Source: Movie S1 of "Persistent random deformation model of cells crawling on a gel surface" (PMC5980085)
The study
The authors film NIH 3T3 mouse fibroblasts crawling on flat photocurable styrenated gelatin gels whose stiffness is set by the duration of light irradiation (about 35, 120 or 410 kPa). They trace each cell's outline and centroid over time to compare cell shape with cell movement.

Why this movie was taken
It is the example recording of cells on the softest of the three gels (34 ± 18 kPa). Cells were seeded sparsely (1,500 cells per square cm) and cultured for 6 h before filming at 37 °C. Single-panel, phase-contrast, greyscale; no fluorescent marker and no drug treatment described. The movie covers 20 h. Images were captured every 5 min; the file has 122 frames, so about 10 min per frame (inferred). The screen width is stated as 1470 µm; the file is in portrait format (480 by 640 pixels), so it is unsure which side this refers to. No clock or scale bar is visible in the frames seen.

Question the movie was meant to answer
How do individual fibroblasts move and change shape over hours on this gel, and is there any relation between the two?

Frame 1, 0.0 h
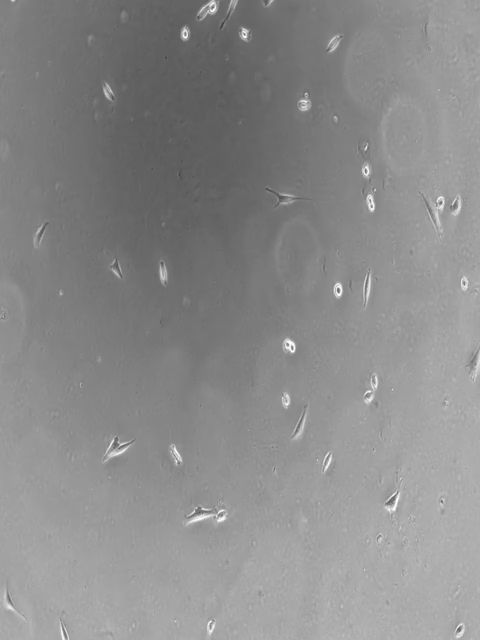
These NIH 3T3 fibroblasts are crawling singly on a gelatin gel, so each cell's shape and path mostly reflect its own machinery and its grip on the substrate. Fibroblasts generally hold gelatin through integrins, directly or via adsorbed fibronectin. Actin polymerization pushes a lamellipodium forward, new adhesions anchor it, and myosin II pulls against them until the rear lets go. Gel stiffness sets how much force those adhesions can build, and about 35 kPa, though the softest gel here, is still firm enough for many fibroblasts to spread. The experiment asks whether a cell's outline, the balance of protrusion and retraction, relates to how its centroid moves.

Six hours after seeding, the cells are in very different states. Some are polarized spindles with tapered ends; one has three arms, suggesting competing protrusions with no settled front; a few are triangular, with a broad edge opposite a tail that may be the rear. Others remain compact, their strong phase halos showing they are thick and weakly spread; they are nearly circular, because this display stretches the field vertically about 1.8-fold and makes round cells look like upright ovals. These could be late spreaders, cells between adhesions, or cells rounding for mitosis; the tight rounded doublets may be new daughters or merely touching neighbours. Most cells have open gel around them, so contacts should constrain few. One frame cannot reveal direction or speed.

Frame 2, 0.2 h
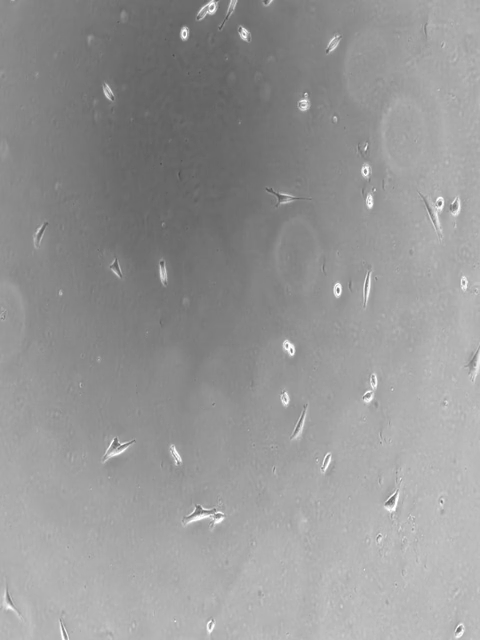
Over these ten minutes the fibroblasts remodel their edges more than they travel. Most spindles and triangles keep their outlines, and their small displacements are hard to separate from a slight shift of the whole field. Short-term stability is expected if established adhesions hold the ends against myosin tension; at typical fibroblast speeds, a cell would cover only a small fraction of its length in this time.

The clearest change is in the small cell touching the large branched cell low in the field. It goes from compact to angular, pushing a process down from the contact while its outer side becomes pointed, probably as actin-driven protrusions gain adhesion. The larger cell also reshapes its margin, so contact may influence both. Elsewhere, a two-lobed rounded body in the upper-right group draws together into a shorter outline, and the central doublet's two bodies shift relative to each other, still without revealing whether either pair are sisters. So shape can change before appreciable centroid movement, but this interval is too short to relate the two.

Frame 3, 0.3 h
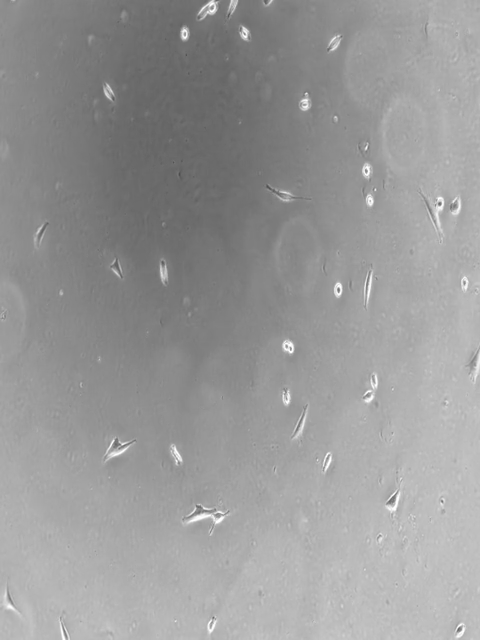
The three-armed fibroblast near mid-field has resolved its competing protrusions. Its short side arm is gone, leaving a spindle between two opposite ends whose tips have barely moved. Probably the side arm's adhesions gave way to myosin-driven contraction while the end adhesions held. The body looks brighter and thicker, as expected if the withdrawn cytoplasm was pulled back into it. Losing an arm can shift the centroid slightly without the cell crawling, so this is not yet migration, and the spindle's leading end is still undecided.

The small cell touching the branched cell continues the spreading seen earlier: its processes are longer and thinner, one reaching away from the neighbour and another running downward, so its extension has lasted over two intervals. A compact cell near the lower edge also draws out a pointed end. The central doublet's bodies sit closer together and have turned slightly, with no sign of spreading. Most other cells hold their shape and place.

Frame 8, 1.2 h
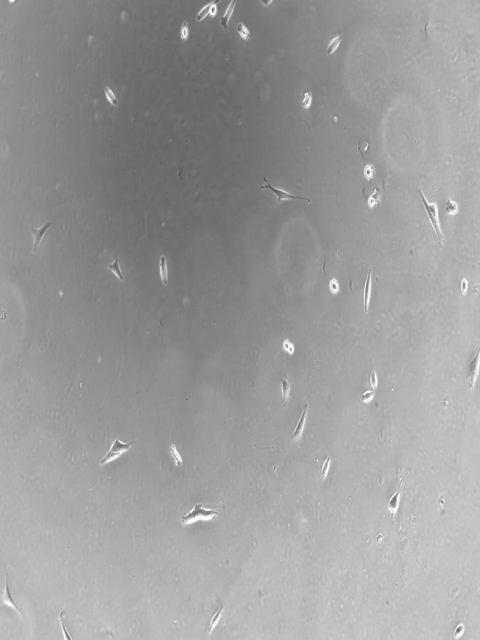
Over this hour the fibroblasts probe and let go more than they crawl. The small cell on the branched neighbour reverses the spreading I described: within about ten minutes it pulls in both processes, then loses its separate outline against the larger cell. Its new adhesions were probably too weak to resist myosin contraction. Near the right edge, a rounded cell likewise flattens against a long spindle until their outlines merge. Overlap or close adhesion explains both cases; phase contrast cannot show fusion.

A rounded cell left of a slender upright spindle pinches into two lobes at 0.7 h and is one round body again by 1.0 h. That could be early cytokinesis with the daughters pressed together, or only a passing contraction.

The mid-field spindle forks at one end while its opposite tip hardly moves, so competing protrusions have returned, now at a probable leading end. The cell below the doublet spreads, compacts, then elongates again, which suggests protrusion and contraction alternate. Near the lower edge, the pointed cell lengthens into a spindle. The doublet turns but stays rounded. Changing shape therefore does not yet guarantee net travel.

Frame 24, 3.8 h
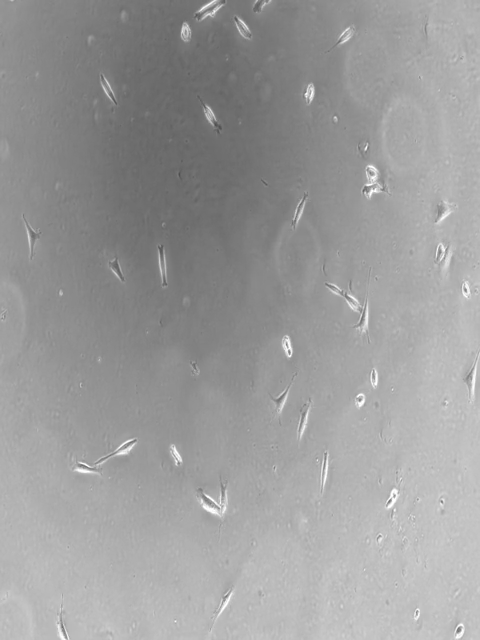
Several fibroblasts now turn shape change into travel. The fastest, starting at the top edge, moves more than two body lengths into open gel as a spindle aligned with its path. It then compacts and re-elongates on a new axis, as if rebuilding its front.

The mid-field cell shows how a turn can work. Its body shifts away from the forked end, which thins into a long tail, so I was wrong to call that end the probable front. Over about an hour it builds a side protrusion, then loses the tail within half an hour and re-forms as a spindle across its old axis. A small remnant where the tail lay suggests the membrane tore before its adhesions released.

The rounded cell that was two-lobed at 0.7 h elongates, then parts into two bodies between 2.5 and 2.6 h. Rounding, lobing, respreading and separation in that order fit a division whose daughters stayed joined for about two hours, though no chromosomes are visible.

The small cell separates from its branched neighbour again, and the merged outline near the right edge resolves within twenty minutes into a rounded cell and a flat one. Both support overlap rather than fusion.

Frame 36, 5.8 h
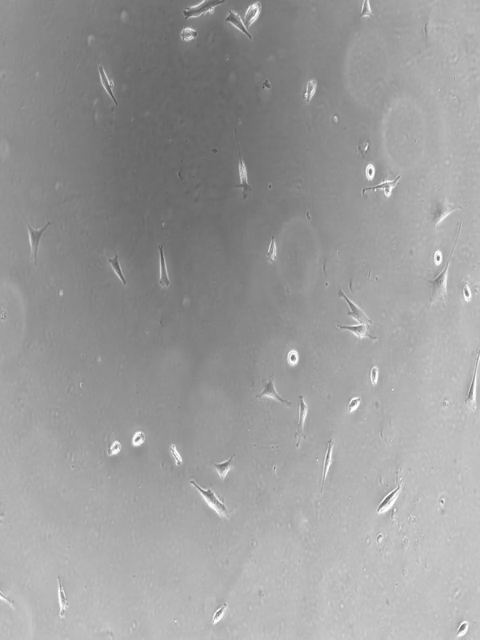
Elongation alone does not make these fibroblasts travel. Several slender cells on the left hardly move in two hours, probably because both ends stay anchored. The spindle in the upper middle does travel: it contracts to a compact body, re-extends within about twenty minutes, then advances down the field with a broad front and a lengthening tail. This suggests that directional asymmetry, with protrusion ahead and slow release behind, matters more than length.

Loss of grip can also move a body. The spindle below it shortens toward its lower end. The joined pair low on the left stays extended for over an hour, then collapses into two rounded bodies, one drawn toward the other, as if stored tension was released when adhesions failed.

The central doublet loses its two lobes by 4.0 h and is one round body by 4.6 h, staying round afterwards. One cell may have climbed on the other, or incompletely separated daughters may have merged; dermal fibroblasts on very soft gels can do the latter (PMC4571092).

The two probable daughters join end to end in one long outline by 4.1 h, but an extra arm shows within it by 5.5 h, so contact explains this better than a return to one cell. Their neighbour loses a long tail and spreads sideways, turning its axis.

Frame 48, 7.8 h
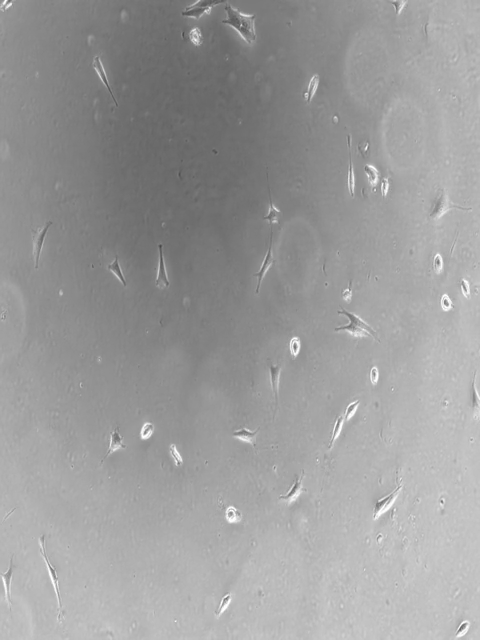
Fibroblasts repeatedly lose grip, contract and rebuild, and these collapses can change their direction. The upper traveller rounds up, shifts sideways, then by 7.4 h draws out a tail again behind a front advancing down the field. This is its second such cycle, fitting intermittent rear release. The shortened spindle below it re-extends over about an hour, so its grip loss was reversible.

In the upper-right cluster, the crosswise spindle compacts by about 7.1 h; twenty minutes later a slender spindle stands beside the rounded cell, roughly perpendicular. If it is the same cell, it has rebuilt its axis without needing a persistent front.

The mid-right branched outline sheds a small rounded body between 7.1 and 7.3 h, which supports the view that the two probable daughters and their neighbour were overlapping, not fused.

Collapse can also be abrupt. The long lower-central spindle becomes a ball between 6.8 and 7.1 h and stays round. The flat cell near the right edge sheds its tail, leaving a strand on the gel, and rounds into a tight ball between 7.6 and 7.8 h. Adhesion failure or mitotic entry could explain both. Several left-hand slender cells still barely travel.

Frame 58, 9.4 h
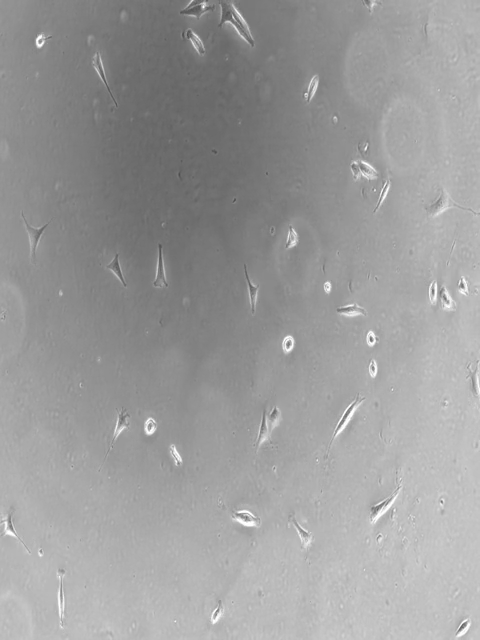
Stretched fibroblasts lose grip at one end and recoil quickly, so retraction supplies much of the displacement here. The low left spindle stays long until 8.1 h, then is pulled toward its lower end by 8.3 h and slowly re-extends there; a small body near its former upper tip is probably torn-off membrane. The upper traveller and the spindle below stay linked end to end until 8.3 h, then part. A strand remains briefly, the traveller rounds up by 8.9 h, and the lower cell shortens and re-elongates, as expected if tension across the contact was released.

Rounding near the right edge now looks mitotic. The flat cell that balled up at 7.8 h lengthens by 8.3 h, is two-lobed at 8.4 h, draws compact again by 8.8 h and respreads by 9.3 h. That order fits early cytokinesis, although two cells are not yet distinct.

The branched mid-right outline resolves into two cells by 8.6 h, as expected of overlap. One later rounds up; the other stays spread.

Smoother crawling also occurs: a central spindle advances down the field, freeing its tail around 9 h and reaching a neighbour. The lower-central ball respreads as one outline, which does not distinguish adhesion loss from joined daughters.

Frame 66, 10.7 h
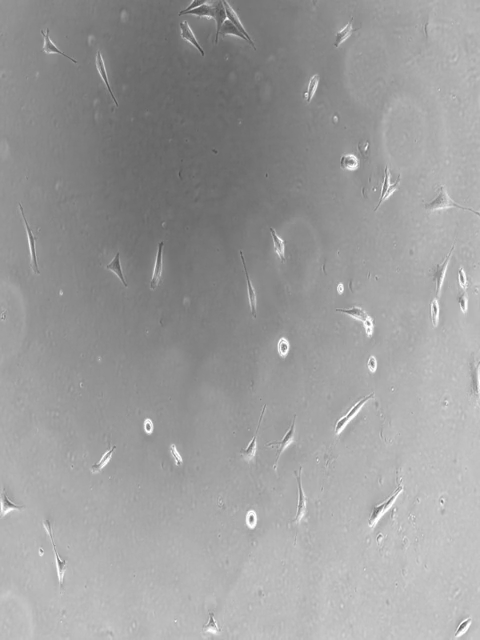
Fibroblasts here often change direction by giving up one anchored end, sometimes reversing. The tailed spindle on the lower left keeps its length until about 10.1 h, then pulls in its upper end and ends up compact near the tail's former tip, so the tail anchorage apparently outlasted the broad end. The low-left spindle also reverses: its lower end lets go and its body shifts up the field. By contrast, the Y-shaped cell on the far left loses an arm by 9.9 h and becomes a long spindle while moving little.

Near the right edge, the cell that rounded at 7.8 h and was two-lobed at 8.4 h spreads as a forked outline, then resolves into a spindle and a compact body by 10.4 h. Division is the likeliest reading, with the daughters parting about two hours after the lobes appeared, like the pair that parted at 2.6 h. The spindle extends along the strand noted earlier, possibly a tether that stayed attached.

Touching cells also separate. The lower-central pair parts, keeping a thin link until about 10.6 h, and both elongate. In the upper-right cluster, one cell rounds by 10.2 h while its partner moves onto the neighbouring spindle. The lower-central cell rounds again by 10.2 h; mitosis remains possible.

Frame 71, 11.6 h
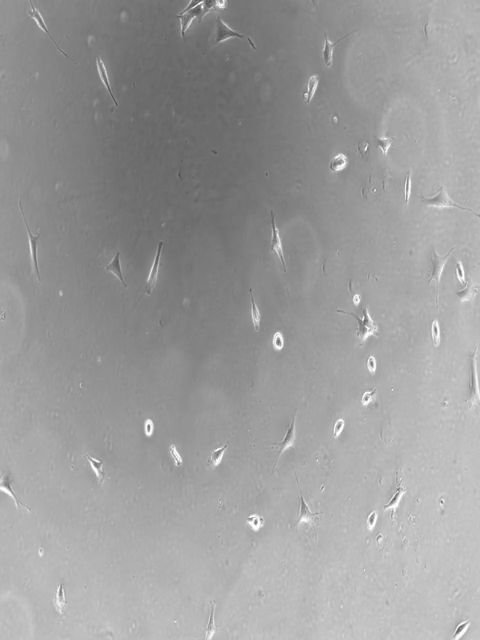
Contracted fibroblasts rebuild quickly here, often along a new axis. The lower-left spindle rounds up by 11.1 h, then re-extends across its former axis by 11.4 h, suggesting that collapse erased its old front and rear. The tailed spindle near the lower-central group loses its long tail, compacts, shifts sideways and starts elongating again. The central spindle instead recoils toward its lower end between 11.1 and 11.2 h, then re-extends along its original line, probably because one anchorage survived.

Paired cells separate under apparent tension. The long lower-right outline holds until 11.4 h, then within ten minutes becomes two compact bodies near its opposite ends, as if a shared contact failed and each cell recoiled to its own adhesions. The pair below it parts more gradually. The overlapping upper-right cells also split; one rounds briefly and re-elongates while the other moves away up the field.

The rounded lower-central cell starts respreading as one irregular body. I see no clear furrow, so adhesion loss is the simpler reading, but joined daughters can share one outline. Several left-hand slender cells barely move.

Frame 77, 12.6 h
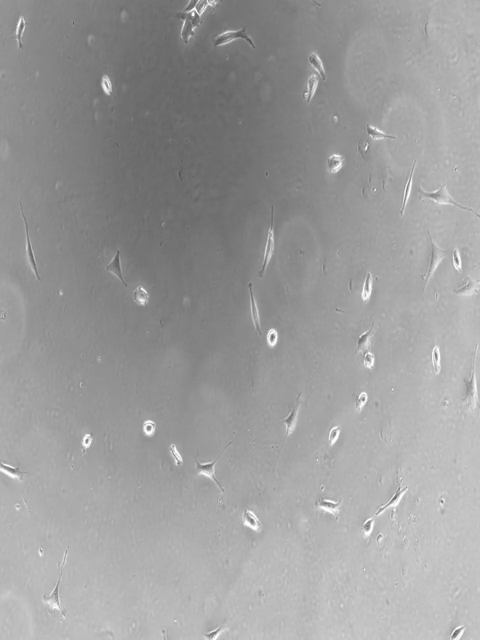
Slow forward crawling and sudden rear release now appear in sequence in one fibroblast. The slender cell left of centre moves its body toward its broad lower end while the trailing side thins into a tail, clearest from 12.1 to 12.4 h; by 12.6 h the tail is gone and the cell is compact. The front probably advanced until tension exceeded the rear adhesions, so its long outline was a stage of movement, not just anchorage.

Anchorage also fails elsewhere. The spindle nearest the top-left corner recoils out of view by 11.7 h and re-enters as a shorter cell. The upper-left spindle beside it, stretched but stationary until now, also starts shortening at 11.7 h and is compact by 12.6 h, almost where it stood; release alone therefore need not carry a cell away. The branched mid-right cell loses its side arm between 12.4 and 12.6 h, leaving a remnant at the former tip, probably torn membrane. The central spindle's forked lower end resolves into one axis.

Contacts remain temporary: two compact cells below the branched one meet, elongate together, then part and round by 12.4 h, whereas the lower-right pair reconnects.

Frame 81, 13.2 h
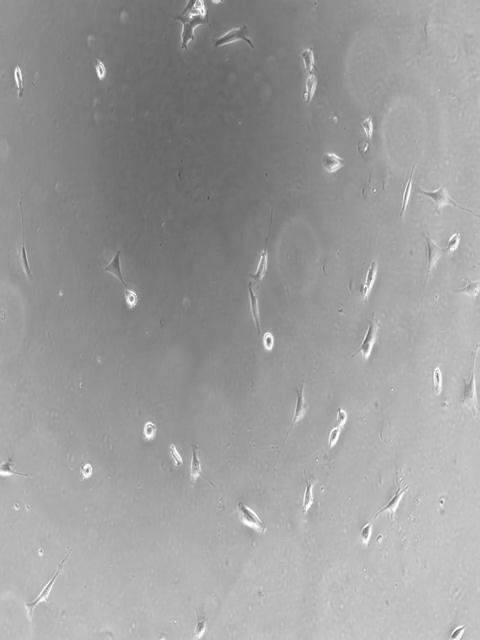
Fibroblasts now turn by two routes: giving up one arm, or contracting completely and restarting. The branched cell low in the centre loses its longest arm between 12.6 and 12.7 h, leaving fragments along its track, probably torn membrane. Over the next half hour it builds a new upright axis while another arm thins into a tail. The nearby crosswise cell balls up by 12.9 h and is a spindle at nearly right angles by 13.2 h.

Protrusion without lasting adhesion gains little: the compact cell left of centre extends a point, holds it for about ten minutes, then rounds up beside the triangular cell.

The central spindle advances its body down the field to its neighbour, and the far-left cell's body narrows above to a long thread. Both upper tips stay put, so rear anchorage still holds while tails lengthen. The small rounded cell near the central spindles stays round without dividing, which favours weak adhesion over mitosis.

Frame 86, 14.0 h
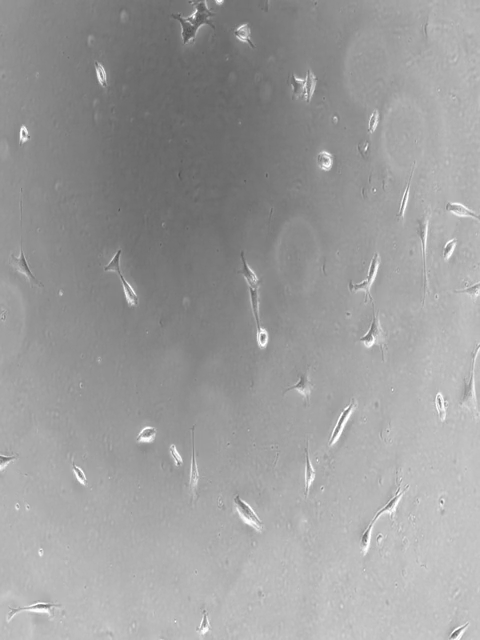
The tails left stretched in the last interval now give way, and what each fibroblast does next depends on the anchorage it keeps. The central spindle's thread tears by 13.6 h, leaving its upper piece on the gel. The body bunches against its neighbour, then within ten minutes sends a new process up the field, so rear release does not ensure continued advance. The low-centre branched cell loses its thin tail by 13.7 h and keeps its new upright axis. The tailed cell below the round central one draws its body up the field, gives up its tail between 13.6 and 13.7 h, leaving a fading strand, and extends sideways.

The right-hand branched cell rounds up by 13.7 h but keeps a process attached, then re-elongates along it by 13.9 h. Surviving adhesions probably guide respreading; the compacted upper-left cell likewise re-extends along its old line. The bottom-left spindle instead drops its upper arm and settles along the remaining, nearly crosswise one.

Protrusion can also last: the compact cell beside the triangular one elongates steadily, this time without recoiling. The triangular cell on the right leaves its rounded neighbour by 13.4 h and lengthens into a spindle. The far-left cell spreads its front, while its thread still holds.

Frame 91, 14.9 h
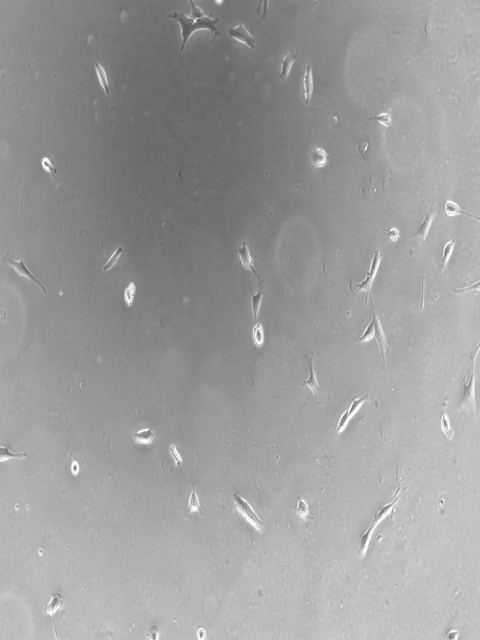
Tail release now completes several slow advances, showing again that a long outline can precede movement. The far-left fibroblast's thread finally breaks at about 14.5 h, leaving a strand on the gel while the body extends a point down the field. The long-tailed cell on the right moves its body up the field, then tears free between 14.7 and 14.9 h, also leaving its tail's tip behind. In both, the distal adhesions probably held more firmly than the stretched membrane. The low-centre spindle instead loses its long upper tail between 14.7 and 14.9 h, ending compact at its advancing end.

Other cells simply recoil. The bottom-left spindle collapses toward one end within ten minutes by 14.5 h, and the slender right-hand spindle shortens toward its lower end and rounds up by 14.7 h.

The compact cell's lengthening did not last: it rounds at 14.4 h and is a ball by 14.5 h, its link to the triangular cell thins and parts, and that neighbour narrows into a spindle. The ball's outline is irregular by 14.9 h, perhaps starting to respread.

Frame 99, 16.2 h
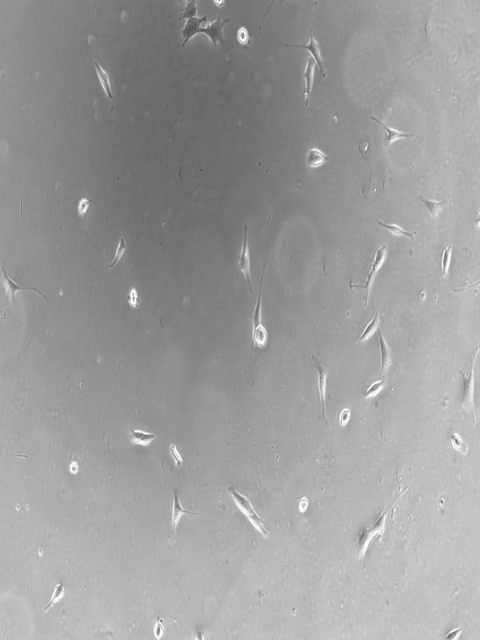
Elongation is not required for travel either: the compact fibroblast at upper left moves about 130 µm, roughly three outline lengths, in 1.3 h while staying thick and mostly compact. It puts out short processes lasting only a few frames, first sideways, then down the field, and its body moves the way each points. Small adhesions probably form, pull and release quickly here, although weak grip and passive drift cannot be fully excluded; in keratocytes, low adhesion also gives small round cells with variable protrusion (PMC3086868). The ball I thought was respreading regains a smooth outline by 15.0 h and stays put, so compactness alone does not predict movement.

A low-centre spindle balls up by 15.0 h, stays round, becomes two-lobed at 15.9 to 16.0 h, then shows one small rounded outline at 16.2 h. The order fits early cytokinesis, but two cells are not yet distinct.

Separations again precede elongation. The central spindle's link to its lower neighbour breaks by 15.4 h, and both stretch up the field. The lower-right pair draws out, then parts between 15.7 and 16.0 h; one rounds while the other recoils upward. The triangular low-centre cell turns crosswise by 15.4 h and builds an upright axis by 16.0 h, travelling little. A small round right-hand cell respreads as one body.

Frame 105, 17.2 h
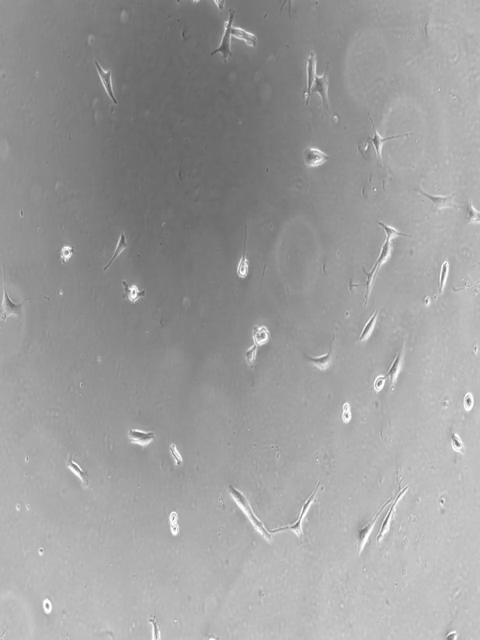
Cell division probably drives some of the rounding here, alongside adhesion loss. The low-centre fibroblast withdraws its side arm, shortens as a spindle, balls up by 16.7 h, holds that shape for about twenty minutes, then narrows at its middle into two lobes by 17.2 h. That order fits mitotic rounding followed by cytokinesis, although chromosomes cannot be seen. The small round cell right of centre becomes similarly two-lobed by 17.2 h. Near the top edge, a round cell becomes two bodies by 16.4–16.5 h, which flatten side by side by 17.2 h, as daughters would. The other low-centre cell, two-lobed at 16.0 h, respreads from 16.5 h as one irregular outline and draws out a long spindle by 17.0 h.

Other cells still recoil: the lower central spindle tears from its long tail between 16.4 and 16.5 h, then slips past its round neighbour, while the upper one broadens its front before rounding within ten minutes, its tail still attached. The round neighbour, which began the movie as a doublet, shows two lobes again from 16.7 h, so it may be two joined cells or one binucleate cell. The long-static ball extends side processes from 16.7 h, and the compact traveller keeps moving down the field.

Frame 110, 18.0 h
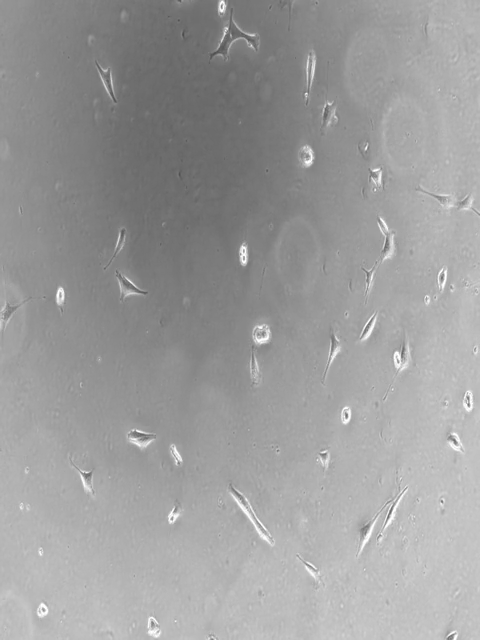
A probable division now completes late in the lower field. The V-shaped pair parts by 17.4 h, and its right member, which had rounded at 15.0 h and been two-lobed at 15.9 to 16.0 h, narrows at its middle and becomes two bodies by 17.7 h that pull apart in opposite directions. The lag of over an hour and a half suggests that daughters spread while still joined, and that traction helps part them; tearing or overlap is less likely after that rounding.

Lobes do not always lead there. The two-lobed low-centre cell is a single oval by 17.4 h and extends a process as one body by 18.0 h; the right-of-centre one also regains a single outline. The top-edge bodies merge into a flat branched outline, so their identity as daughters is uncertain. The central spindle's rounded body, now free of its tail, becomes two-lobed, but that shape alone cannot establish cytokinesis.

Anchors also fail. The upper-right branched cell loses its side arm, then its upper one, collapsing downward by 17.7 h. Release can clear the way for a new axis: the crescent-shaped cell compacts by 17.7 h and is an upright spindle ten minutes later. The long-static ball finally flattens into a triangle, while the compact traveller briefly elongates along its downward path.

